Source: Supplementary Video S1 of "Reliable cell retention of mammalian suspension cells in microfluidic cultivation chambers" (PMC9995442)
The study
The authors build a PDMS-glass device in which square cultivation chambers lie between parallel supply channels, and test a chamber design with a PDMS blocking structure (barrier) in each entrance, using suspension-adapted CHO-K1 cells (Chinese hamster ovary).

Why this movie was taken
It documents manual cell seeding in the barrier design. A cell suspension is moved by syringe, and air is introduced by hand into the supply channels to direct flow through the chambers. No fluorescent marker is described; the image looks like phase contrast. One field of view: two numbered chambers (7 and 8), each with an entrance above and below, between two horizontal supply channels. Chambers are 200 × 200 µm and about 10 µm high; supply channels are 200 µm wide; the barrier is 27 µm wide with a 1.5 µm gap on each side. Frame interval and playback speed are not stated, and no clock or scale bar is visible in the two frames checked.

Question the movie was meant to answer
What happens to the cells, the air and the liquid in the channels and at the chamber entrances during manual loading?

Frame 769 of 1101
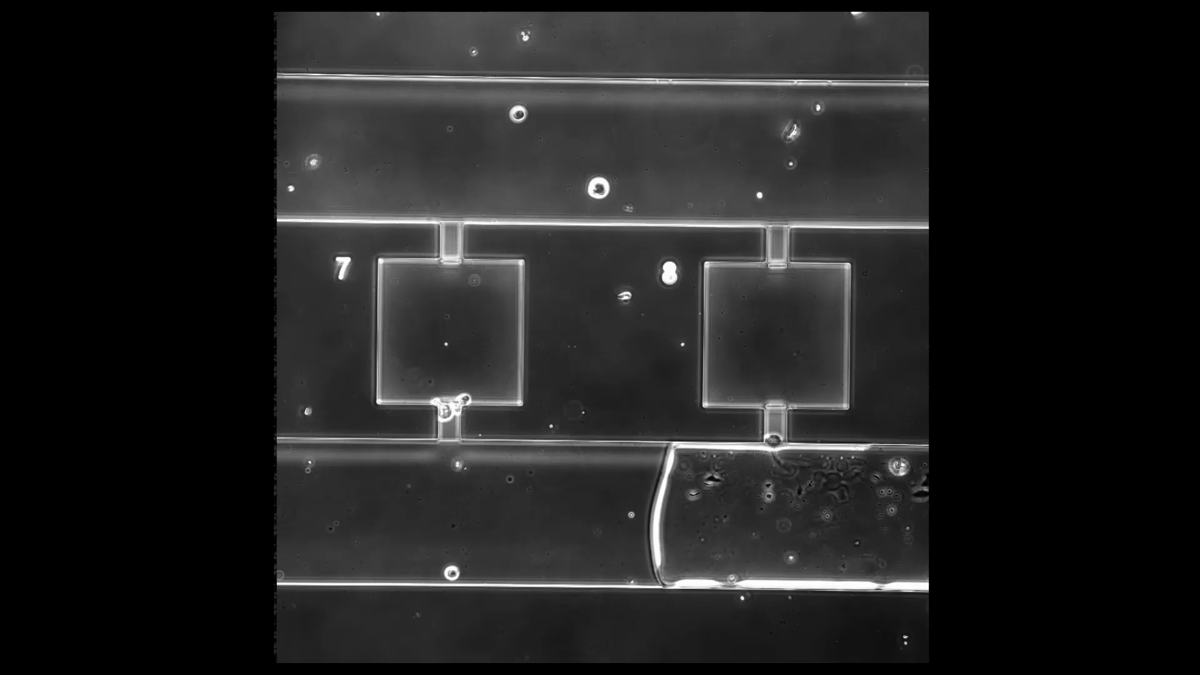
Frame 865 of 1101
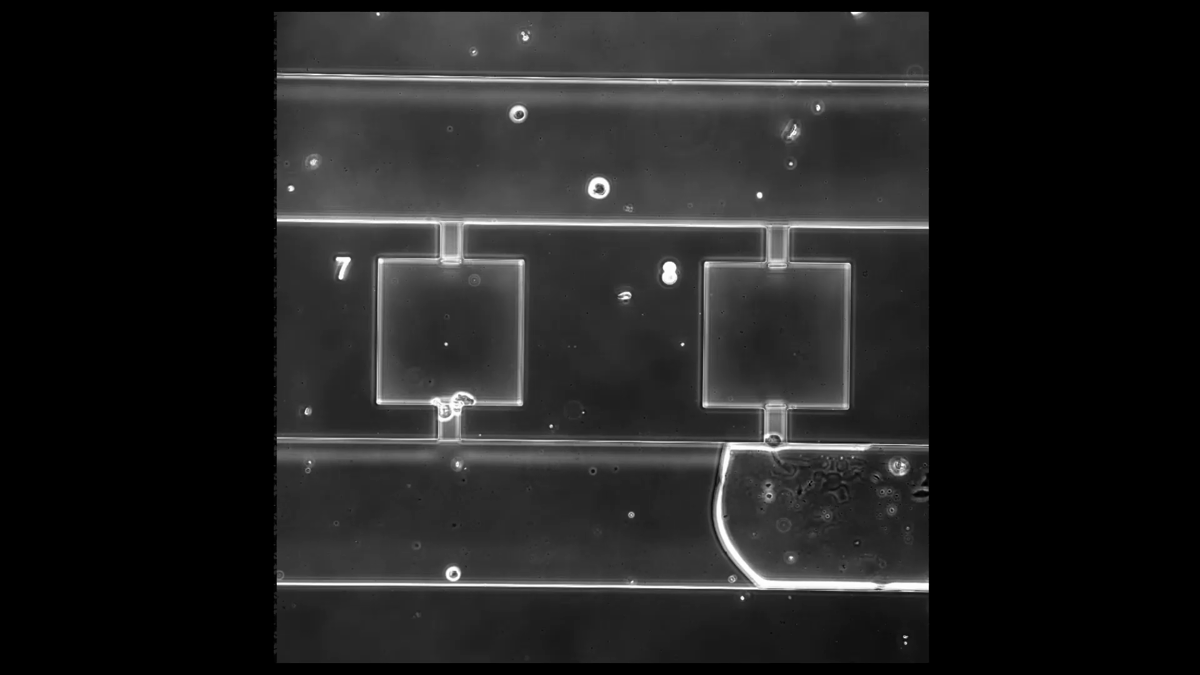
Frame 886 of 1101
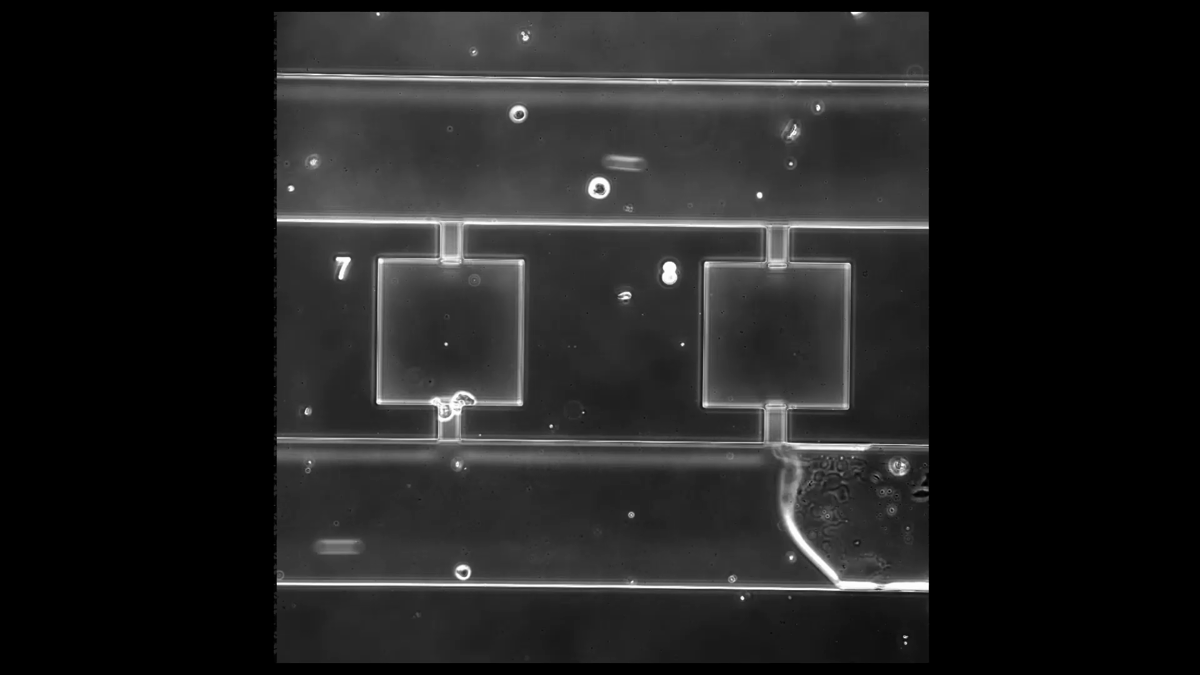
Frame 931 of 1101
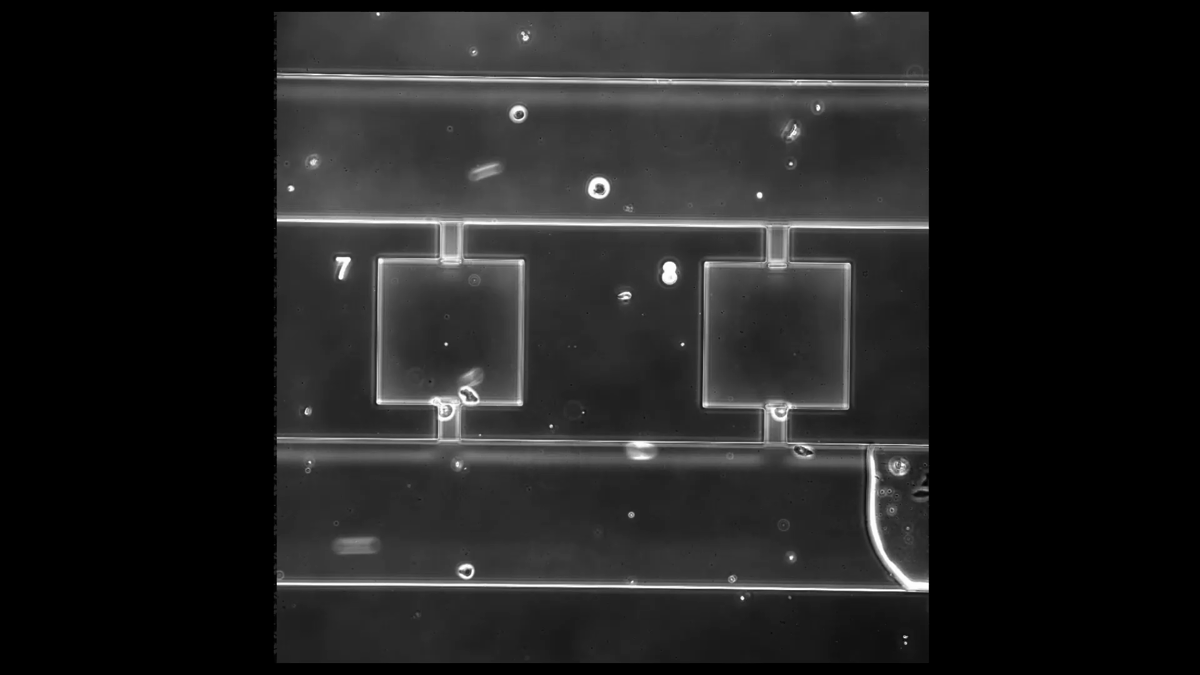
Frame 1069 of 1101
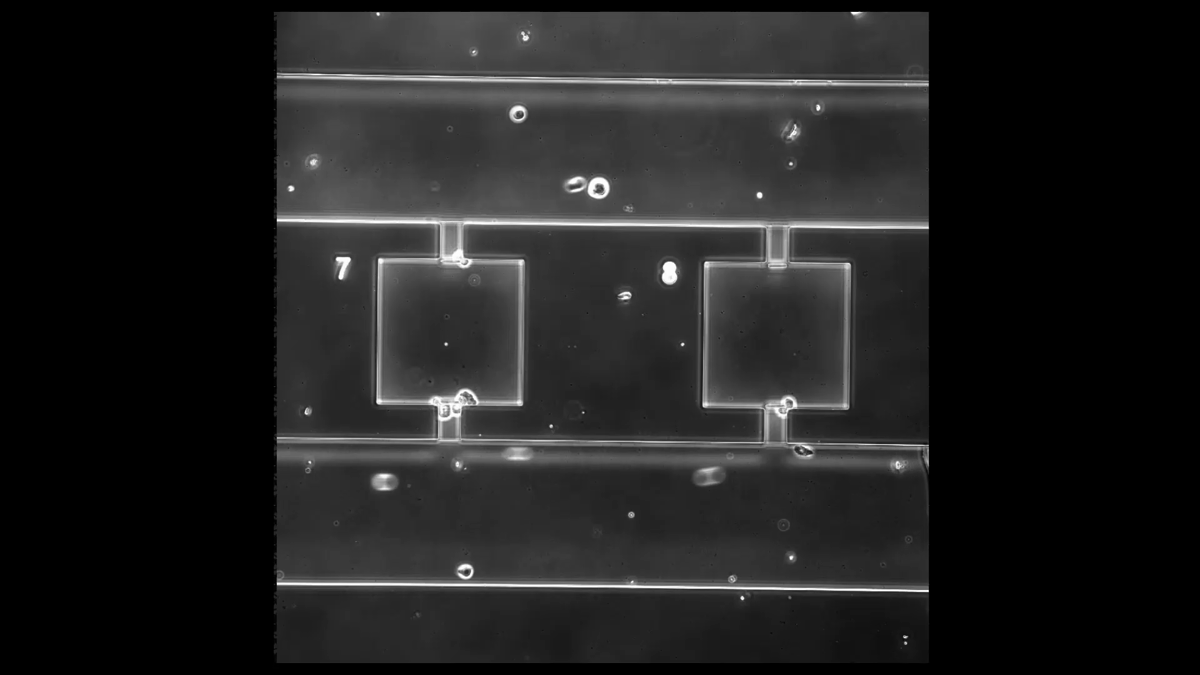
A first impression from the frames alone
Slowly squeezed cells become dark and granular, while quickly passing cells may stay refractile. The first cell to pass barrier 7 was held for several hundred frames. From 816 it is a flattened, granular body with a bright rim, and it keeps that look to the end. The long-held cell at barrier 8's downstream gap takes on a similar look by 1099. In contrast, the cell that crossed barrier 7 after a short hold is bright and compact at 942. This suggests that duration of confinement, not just passage, sets injury, blebbing or loss of cytoplasmic contrast. The sample is very small, one quick passer at 1004 looks lobed and dark inside, and flattening in a 10 µm chamber could also lower contrast.

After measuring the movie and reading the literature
No visible sign that slow squeezing injures cells
Two cells held for a long time in narrow slits look dark with a bright rim afterwards, but one cell held about a tenth as long has the same kind of look once it stops moving, so this movie does not show that holding time injures cells.

The test this claim needs, injury measured against hold time in many cells, cannot be run: there is no viability dye, no clock, and five scorable cells at two barriers. What can be checked is the contrast in looks.

CHO cells are pushed through a slit about 1.5 µm wide. Two were held long, A for about 390 frames and D for about 180. Both, 2 of 2, have a bright rim and dark centre afterwards, and A stays irregular, although D is still partly in its gap at the end.

Three cells held for less, C, E and F, were followed. Only E, held about 30 frames, came to rest, and it too has a bright rim and dark lobed centre: 1 of 1. C, described as bright and compact at 942, is smeared by motion there and shows a dark centre a few frames earlier. E itself looks pale while moving and dark-centred when still, and software blur removes its dark core. Moving and still cells should not be compared.

One measurement went against me. In raw grey E is darker than A and D (72-74 against 95-102), but relative to the local background A and D are the darker ones: 1.18-1.32 times background, against about 1.8 for E and about 2 for C and F. A and D lie beside the bright wall and E in mid-chamber. When E reaches the wall it gives 1.35 and a core of 101, close to A and D. That is one cell, squeezed again at that moment, so position is the likely but not proven reason.

Other movies help only partly. In S4, without barriers, 6 of 6 cells picked have dark centres. In S5, with barriers, 8 of 8 have centres brighter than background, so I no longer claim that flattening in the shallow chamber explains the look. A ruffled S5 cell is round within about an hour and probably divides by 9 h 40 min, but it touches a neighbour first. Against harmless passage, one pale granular body beside an S5 gap does not divide for 53 h; its history is unseen and it lacks the bright rim of A and D.

The paper warns of shearing, reports 89.3% viability after loading and sees no growth effect; it gives no hold times. The nearest hold-time study opened shows red cells darkening in a constriction, read as shape change. Damage to A remains possible. The proposed link between hold time and injury is not supported here.

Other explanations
(1) Longer hold causes more injury (first reader). FOR: 2 of 2 long-held cells are dark relative to local background, 1 is irregular. AGAINST: 1 of 1 still shorter-held cell has the same kind of look; no dose order that survives a change of background treatment; no dye. About 6% as something true that this movie hints at.
(2) Some cells are damaged at gaps, regardless of hold time. FOR: A's outline does not recover; the paper reports 10.7% dead; in S5, 1 pale granular body beside an upper gap stays without dividing from 0 to at least 53 h (frames 21-180), and debris sits at another gap until it is gone by frame 100. AGAINST: that S5 body lacks a bright rim, unlike A and D, and its origin is unseen. About 20% for A; can coexist with the main explanation.
(3) Cell size sets both hold time and look. FOR: C is the smallest (area ~266 px; A ~328; E ~434). AGAINST: E is the largest separate cell yet passed quickly, through the other gap. About 8%.
(4) Flattening in the shallow chamber darkens cells. FOR: S4 cells. AGAINST: S5 cells. Untested; about 30% as a contributor.
(5) Focus or lighting change: fixed edges and particles look unchanged. About 2%.

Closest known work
Nearest opened: PMC9995442 (source), same device and cells, population viability and growth after loading, no hold time.
Nearest on hold time, opened by passages: PMC6190292, red blood cells held 5 min in a constriction gradually darken and shorten, read as shape adaptation and thickening. Different cell, no nucleus, measured inside the constriction.
PMC11208511 (passages): breast cells through 5 x 5 µm, 89.7% viable at 1.5 h, 71.3% at 6 days. PMC6255798 (passages): HeLa through 7 µm, about 50% viable, larger cells enter more slowly. PMC10427377 (passages): transient confinement rarely kills, days of confinement can.
PMC12933115 and PMC11117831: search abstracts only, not opened.
Left as new: nothing shown; only the untested question of whether hold time in a slit predicts injury in suspension CHO cells.

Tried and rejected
My first statement that E is the darkest cell: true in raw grey only, reversed after local background correction, so withdrawn as an argument. My claim that the dark look is general for healthy cells: held in S4 (6 of 6) but not in S5, so narrowed. Flattening as the main cause: now untested. The halo-filled erosion metric is contaminated by the rim; A's fill merges with the wall. The enclosed-core metric finds no core in A at 817, C at 937-943, F, or the ring at 1099; at several thresholds F gives none at all. Automatic segmentation failed in S5. E leaving into the channel was too blurred to score. In S5 the ruffled cell at 0 h becomes round by about 1 h, and the lower of two cells, probably the same one, divides by 09:40, but the two touch at frames 46-48, so identity is not certain.

